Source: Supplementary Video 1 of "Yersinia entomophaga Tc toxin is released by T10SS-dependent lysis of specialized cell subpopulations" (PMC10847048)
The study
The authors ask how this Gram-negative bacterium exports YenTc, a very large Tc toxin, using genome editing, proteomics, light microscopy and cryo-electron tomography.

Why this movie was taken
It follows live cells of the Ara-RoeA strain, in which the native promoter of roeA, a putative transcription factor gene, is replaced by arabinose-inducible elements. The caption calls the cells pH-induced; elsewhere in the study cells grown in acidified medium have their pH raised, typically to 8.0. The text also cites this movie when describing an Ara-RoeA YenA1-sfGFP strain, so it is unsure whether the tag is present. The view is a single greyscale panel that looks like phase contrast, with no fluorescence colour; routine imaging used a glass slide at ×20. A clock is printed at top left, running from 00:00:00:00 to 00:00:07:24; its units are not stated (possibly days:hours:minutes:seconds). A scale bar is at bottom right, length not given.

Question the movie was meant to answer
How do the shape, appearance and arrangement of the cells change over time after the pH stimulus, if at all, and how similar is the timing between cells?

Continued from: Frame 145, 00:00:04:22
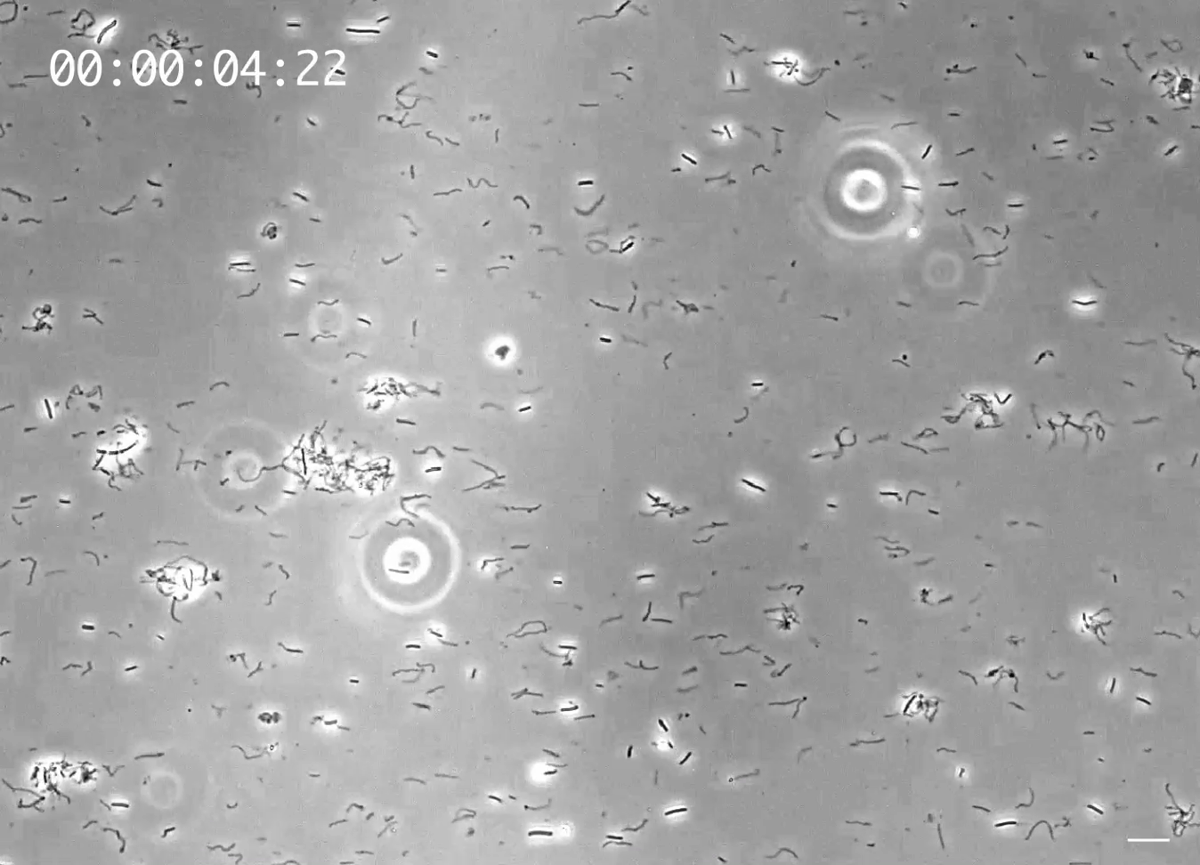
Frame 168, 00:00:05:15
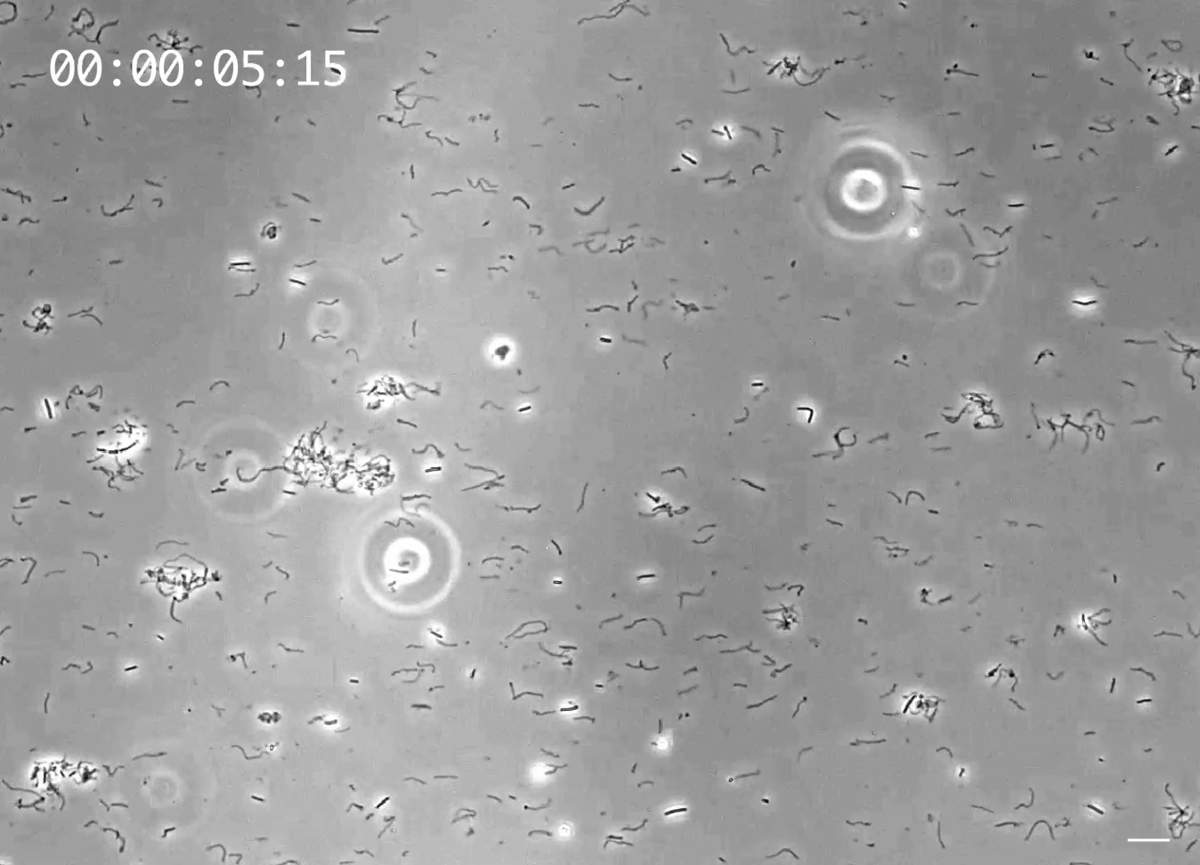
Content loss continues among the remaining full Yersinia cells, and the holdouts thin out without a shared final burst. The bright clump at upper right-centre dims to a ragged cluster, and many short rods fade. A long rod right of centre keeps its halo for most of the interval, then thins and dims while still nearly straight. Escape of dense cytoplasm can therefore probably precede the bending seen in other cells, with residual wall stiffness holding the rod shape at first.

Weak flow carries full and emptied cells alike. The dark V-shaped pair crosses the collapsed right clump and tumbles leftward past a looped envelope, so it was passing through rather than landing, as I said earlier. A grey, thin body drifts the same way, so a disappearing rod need not have lysed.

Scattered dark, haloed rods persist, including those beside the left clump. They may be slower to reach a lysis threshold, or may lack the responsive state; this contrast cannot separate these.

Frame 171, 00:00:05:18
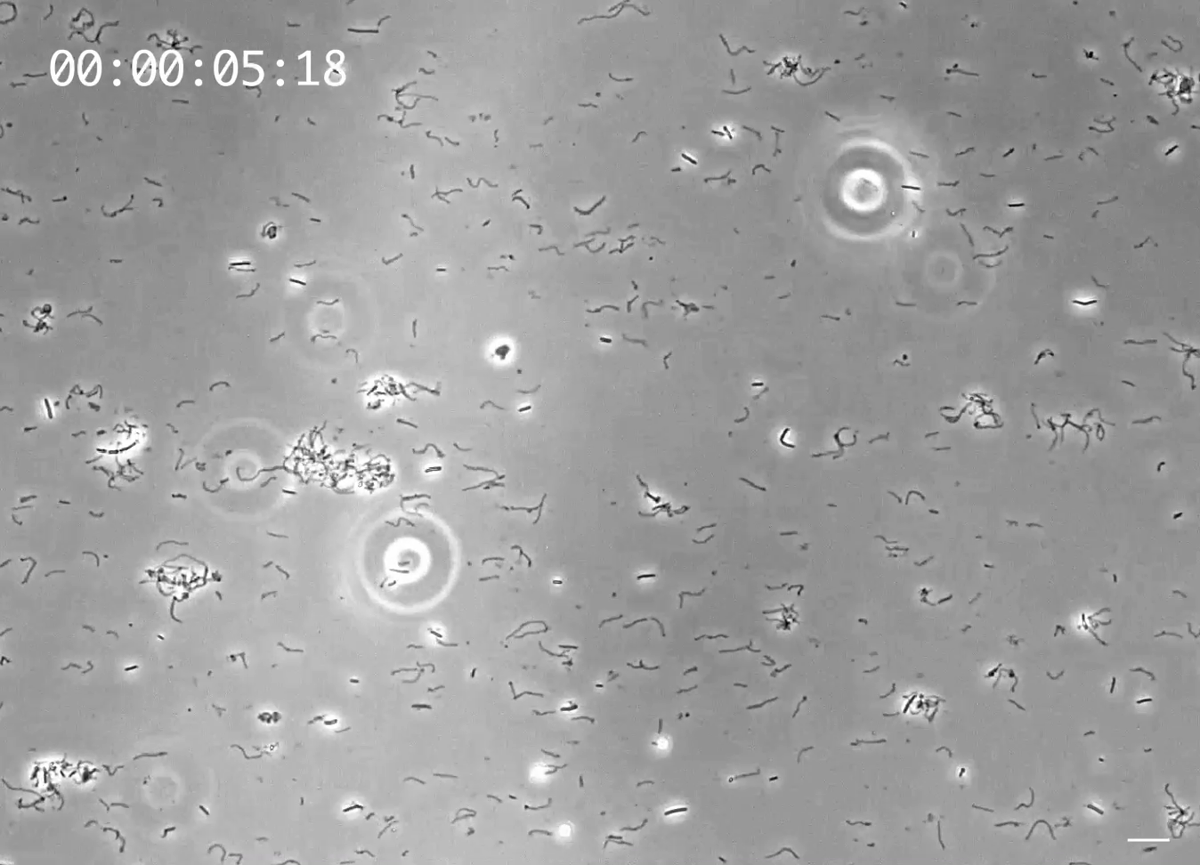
The Yersinia cells mostly hold their state over this short interval: anchored full rods stay dark and haloed, collapsed envelopes stay grey, and no cell shows an unambiguous loss of contents. The response is staggered enough for gaps like this to occur between failures.

Weak flow accounts for most of the change. The dark V-shaped pair keeps tumbling the same way while its bend roughly persists, so its two rods are probably still joined at a pole. Several full single rods drift the same way, and one enters at the right edge. A thin, emptied body also travels downstream in one piece and comes to rest against a wavy one near the middle, which suggests that enough cell wall survives to hold the envelope together.

The best candidate for a failure is a glowing point beside the large ring, which becomes a small dark upright body at the last step. It could be emptying, or an intact cell standing on end and tipping into focus.

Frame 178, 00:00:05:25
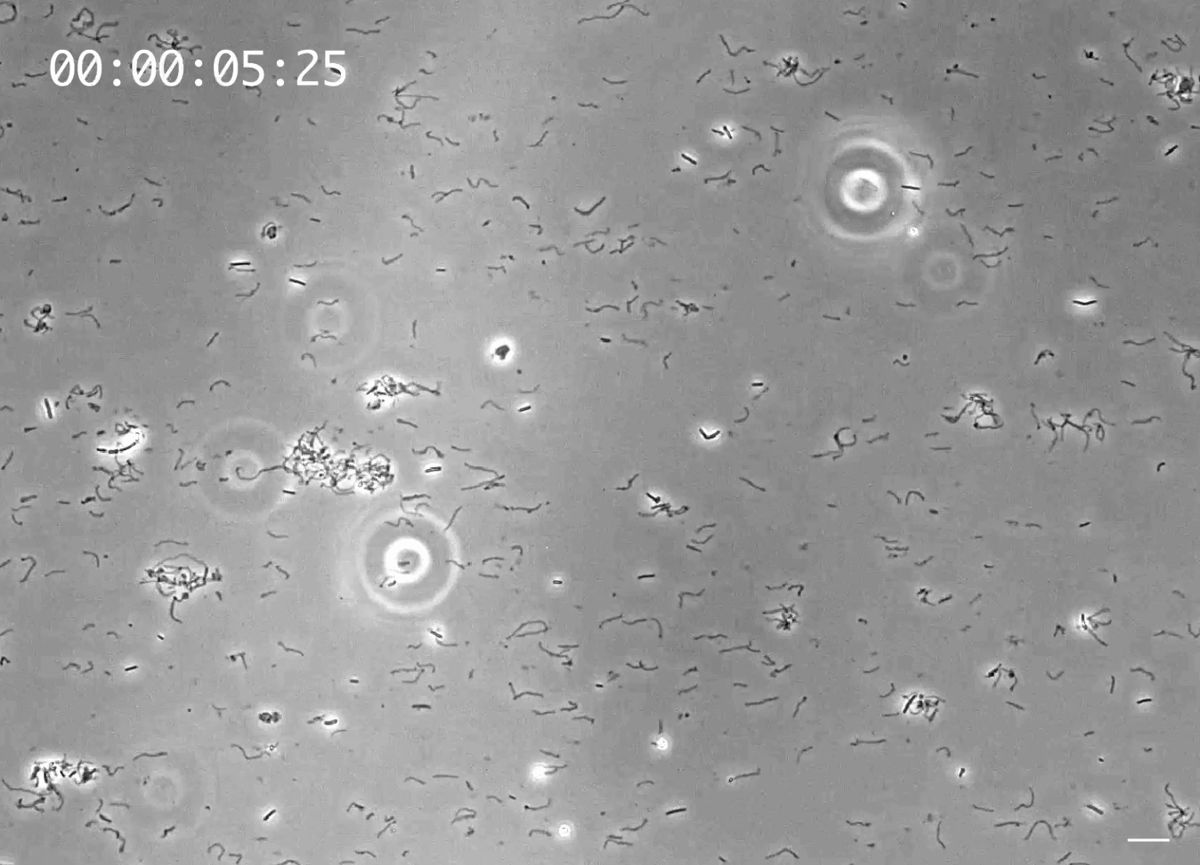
Content loss in the Yersinia cells has slowed to scattered individual events. Several anchored rods, including a long one right of the large lower ring and another near the bottom, lose much of their halo and look thinner in place while nearby full rods stay crisp. They are probably leaking cytoplasm, although they remain straight and dark, so this is not yet full collapse.

The glowing point beside the upper ring corrects my last reading: its dark upright body becomes a bright point again, which suits a standing cell tipping through focus better than emptying.

Flow still moves both states. The full V-shaped pair rolls over as it drifts, keeping its bend, so its rods are probably firmly joined. The emptied body that I said had come to rest slides past its wavy neighbour toward the lower ring, and a limp one leaves the small mixed cluster. Spent envelopes therefore stay coherent yet hold only weakly to neighbours.

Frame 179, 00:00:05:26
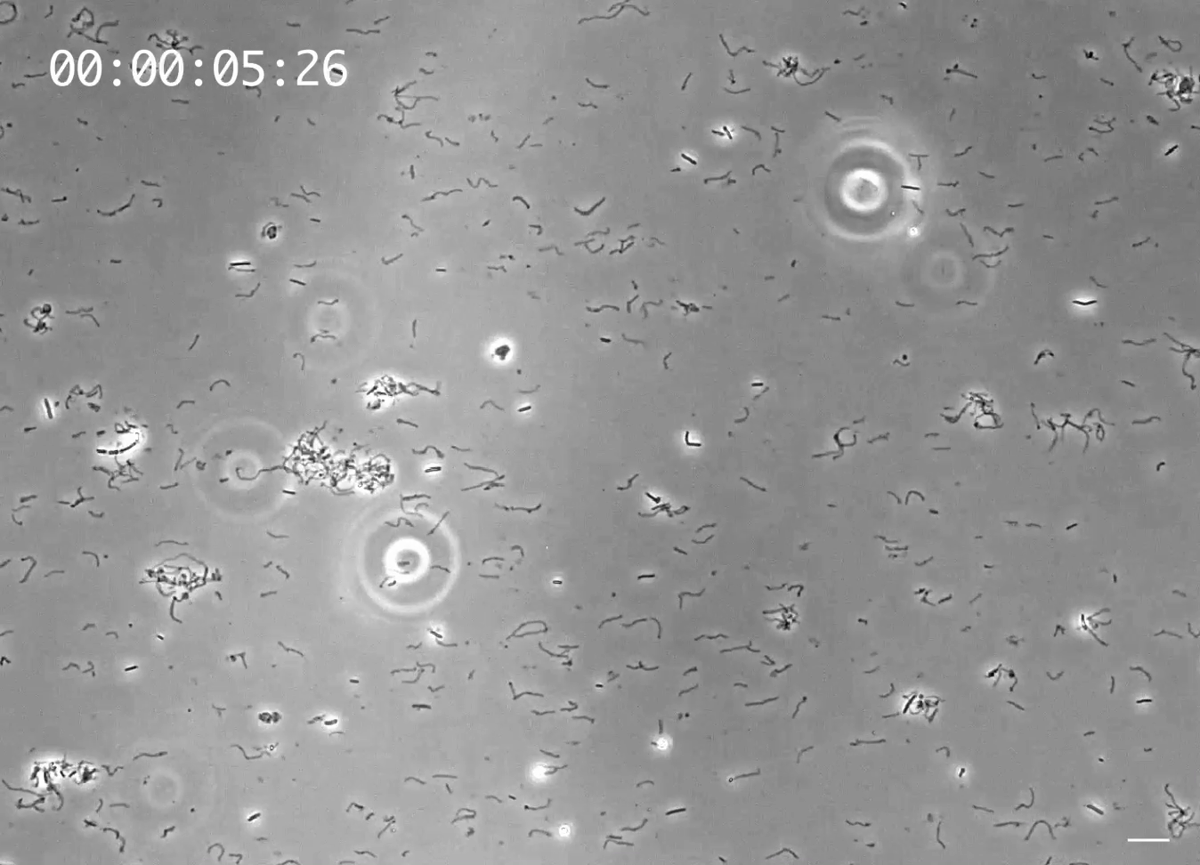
Most of the remaining full Yersinia cells keep their contents over this single step. The clear exception is an isolated rod at upper left, just below a full rod that lies parallel to a thin, kinked, already emptied body. The isolated rod loses most of its halo and looks thinner and greyer without moving or bending, while the full rod beside the emptied body stays crisp. Dense cytoplasm is probably escaping before the wall goes limp, as suggested for the long rod earlier, although one step cannot exclude slight defocus.

Everything else is transport. The V-shaped full pair drifts left and turns until it looks like an L, with the rods still meeting at one end, which again supports a joined pole. A thin, emptied body at the edge of the large lower ring slides the same way by a similar distance, as does a full rod at lower left. Weak flow thus carries full and spent cells alike, while collapsed clumps and many single envelopes stay anchored, so emptying does not by itself release cells from the surface.

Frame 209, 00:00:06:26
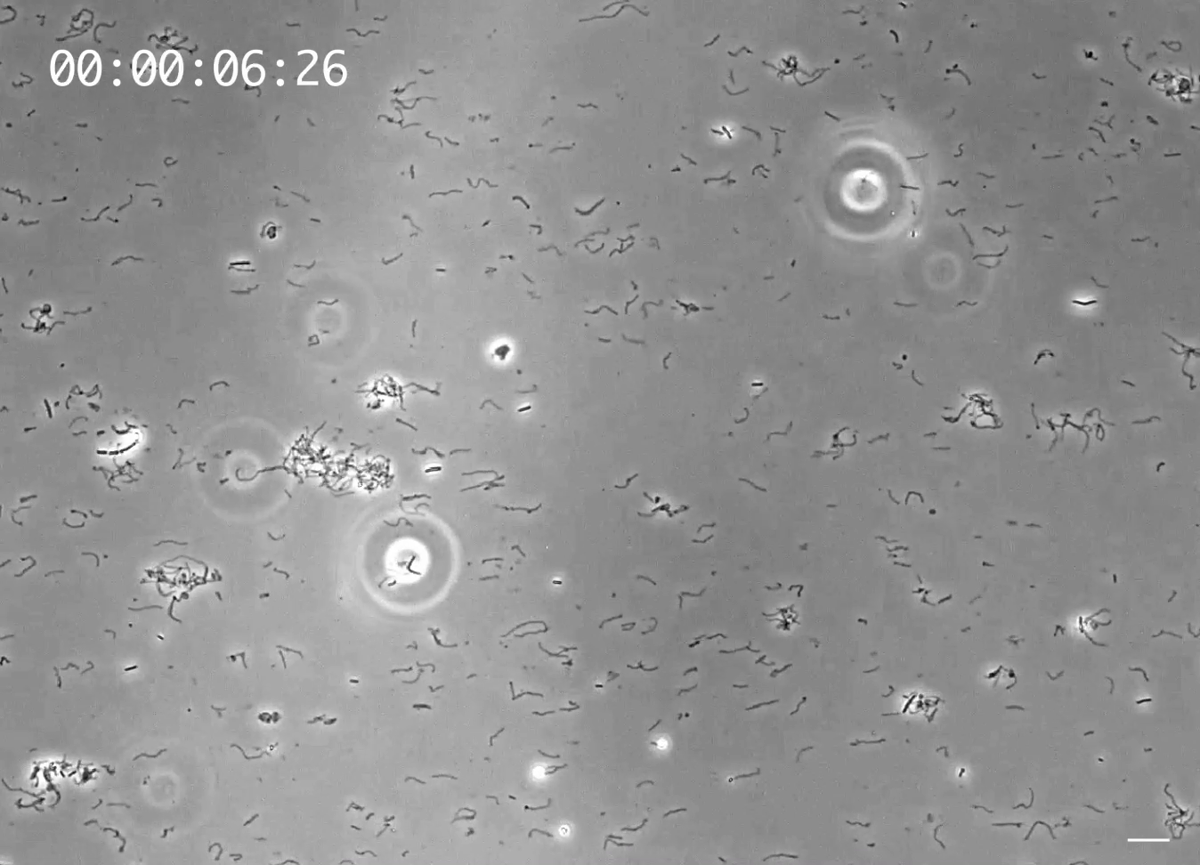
Content loss continues one cell at a time among the remaining full Yersinia. The isolated rod at upper left stays halo-free and thins to a wavy grey body, supporting real emptying over defocus; it kept its shape at first and bent only later, so loss of contents comes before loss of stiffness. A rod beside the small mixed cluster below the lower ring loses its halo early, and the free rod near the upper cluster fades later. The dark rod in the mixed cluster near the middle dulls only towards the end, although emptied neighbours touched it throughout. Contact with leaked contents is therefore not enough to trigger prompt failure; each cell probably reaches its own lysis threshold. Failures are sparser than at the height of the response, probably because few full cells are left to fail.

The V-shaped pair tumbles on, keeping its bend, then nearly halts over the lower ring, perhaps caught on the surface; glare there hides whether it is still full. The full rod at upper left stays haloed against its emptied partner, as do several short rods elsewhere, as slower or unresponsive cells would.

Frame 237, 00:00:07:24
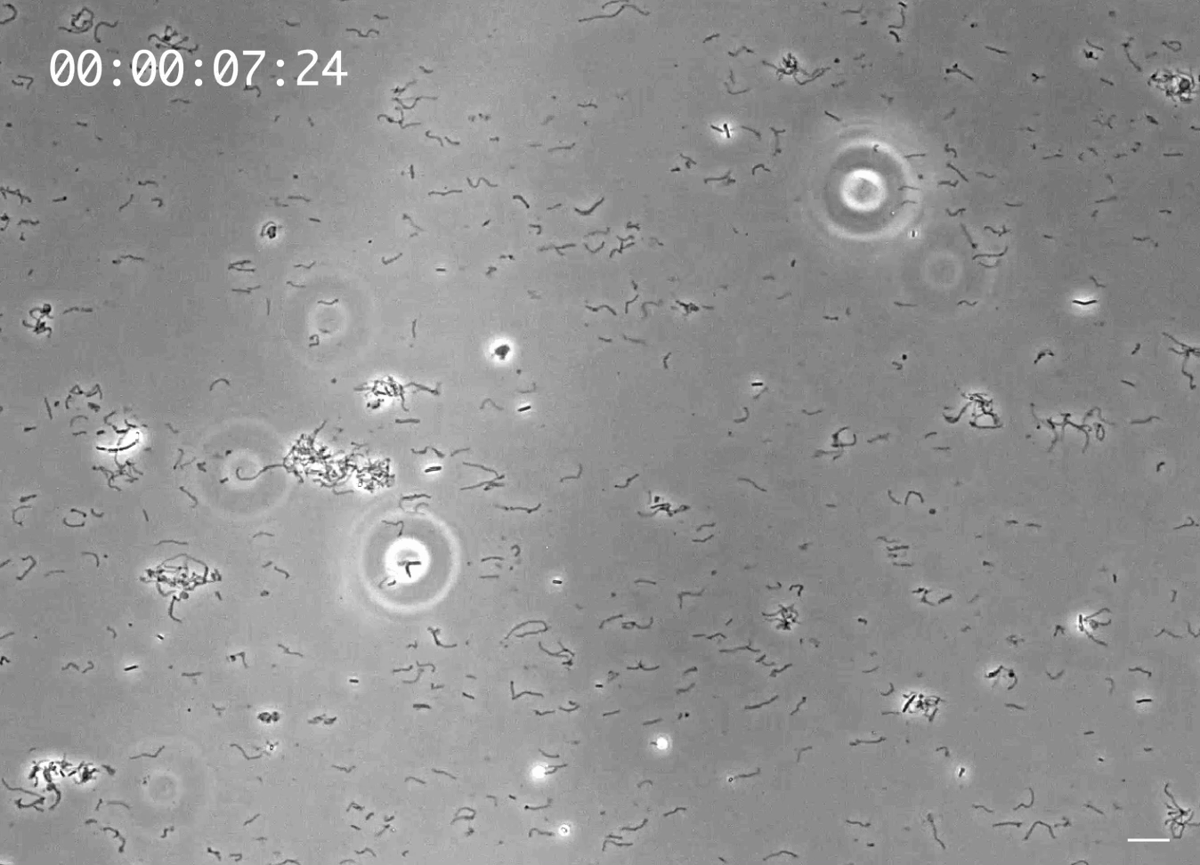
The last full Yersinia cells are still failing individually, so some holdouts were slow rather than unresponsive. At upper left, the full rod that had stayed crisp beside a thin, emptied body loses its halo at about 07:10 and becomes a grey, kinked body in the same place. It outlasted its emptied neighbour, and the isolated rod nearby, by a wide margin, so touching a spent cell did not set its timing. The upright dark rod beside the left clump also thins early.

The V-shaped pair pivots over the lower ring but no longer travels, probably held at one point. Its rods remain dark, so they may still be full. Limp envelopes elsewhere shift or leave, showing that weak flow persists. From about 07:13 the picture is held still while the clock runs on, so the quiet ending does not show that lysis has stopped.

Most cells are now collapsed envelopes: of about a hundred small objects followed since settling, roughly nine in ten lost their halo in place. Across the movie, a delayed, staggered response with rapid individual failures fits regulated lysis that could release large toxins such as YenTc. Neither toxin nor lysis protein is visible, and without a control strain the roles of pH and RoeA cannot be separated here.

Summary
Yersinia entomophaga cells keep a dense cytoplasm inside a Gram-negative envelope, and in this strain arabinose controls roeA. From 00:00 to about 00:10 flow sorted the cells, carrying off loose clumps while attached rods stayed dark and straight. A few limp, halo-free bodies were already present as the cells settled, and at about 01:15 the first rod lost its halo in clear view. Failures then spread cell by cell. A single cell typically loses its halo within a few frames while still straight, then thins, greys and kinks more slowly, probably because protein and ribosomes escape before the wall goes limp; clumps dim stepwise. By 04:22 most cells had emptied, and scattered holdouts kept failing until the picture freezes at about 07:13. The spent envelopes persisted. Regulated lysis that frees very large toxins such as YenTc would fit this pattern, and other work shows that RoeA activates both exoprotein and lysis-cassette genes in this species (PMC10101115), but the movie shows neither toxin nor lysis proteins. The clock probably counts playback frames, so real durations are unknown.

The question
The movie answers clearly that the cells change: straight, dense rods and glaring clumps become thin, wavy, low-contrast bodies and ragged knots (compare 00:10, 02:20, 05:15 and 07:13). Timing is only loosely shared. Of 97 small, settled objects followed from 01:09, 86 lost their halo in place; the middle half did so between about 03:05 and 04:17, but the full spread runs from 01:23 to 07:07 or later, although each loss usually takes only a few frames. Nine were still haloed when the picture froze. Changes in arrangement come mostly from flow and settling, then from clumps collapsing in place. The movie only partly answers whether pH causes this: it has no unstimulated or uninduced control, no marked stimulus time and no confirmed real-time scale. Drifting cells also prevent an exact count of the fraction emptied.

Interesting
A few rods stay full at 07:13 among emptied neighbours. They could lack RoeA, lysis proteins or pH responsiveness; in E. coli, arabinose induction is all-or-none and variably delayed between cells at low inducer (PMC3935871). That holdouts exist is fairly certain; the cause is a guess. A roeA-promoter reporter with a viability dye would test it.

Emptied cells neither round up nor vanish; they become wavy and move as coherent bodies, and joined pairs can stay joined. Their walls may be cut or weakened rather than dissolved. I am confident of the persistence, less so of the mechanism. Cryo-electron tomography and fluorescent peptidoglycan labelling during lysis, with endolysin mutants, could test this.

Neighbours do not clearly trigger one another. At upper left a full rod lay against an emptied body from about 01:05 and failed only at 07:10, and among tracked cells close neighbours differed in timing about as much as random pairs. Cells with brighter halos tended to fail earlier, whereas longer ones did not. Each cell's own state may therefore set its timing; elsewhere, toxin-expressing cells of this species were seen to elongate and thicken before losing contrast (PMC10847046). Confidence is moderate, because halo also depends on focus and crowding. Lineage tracking with a lysis-gene reporter, and adding lysate to separated cells, would test this.

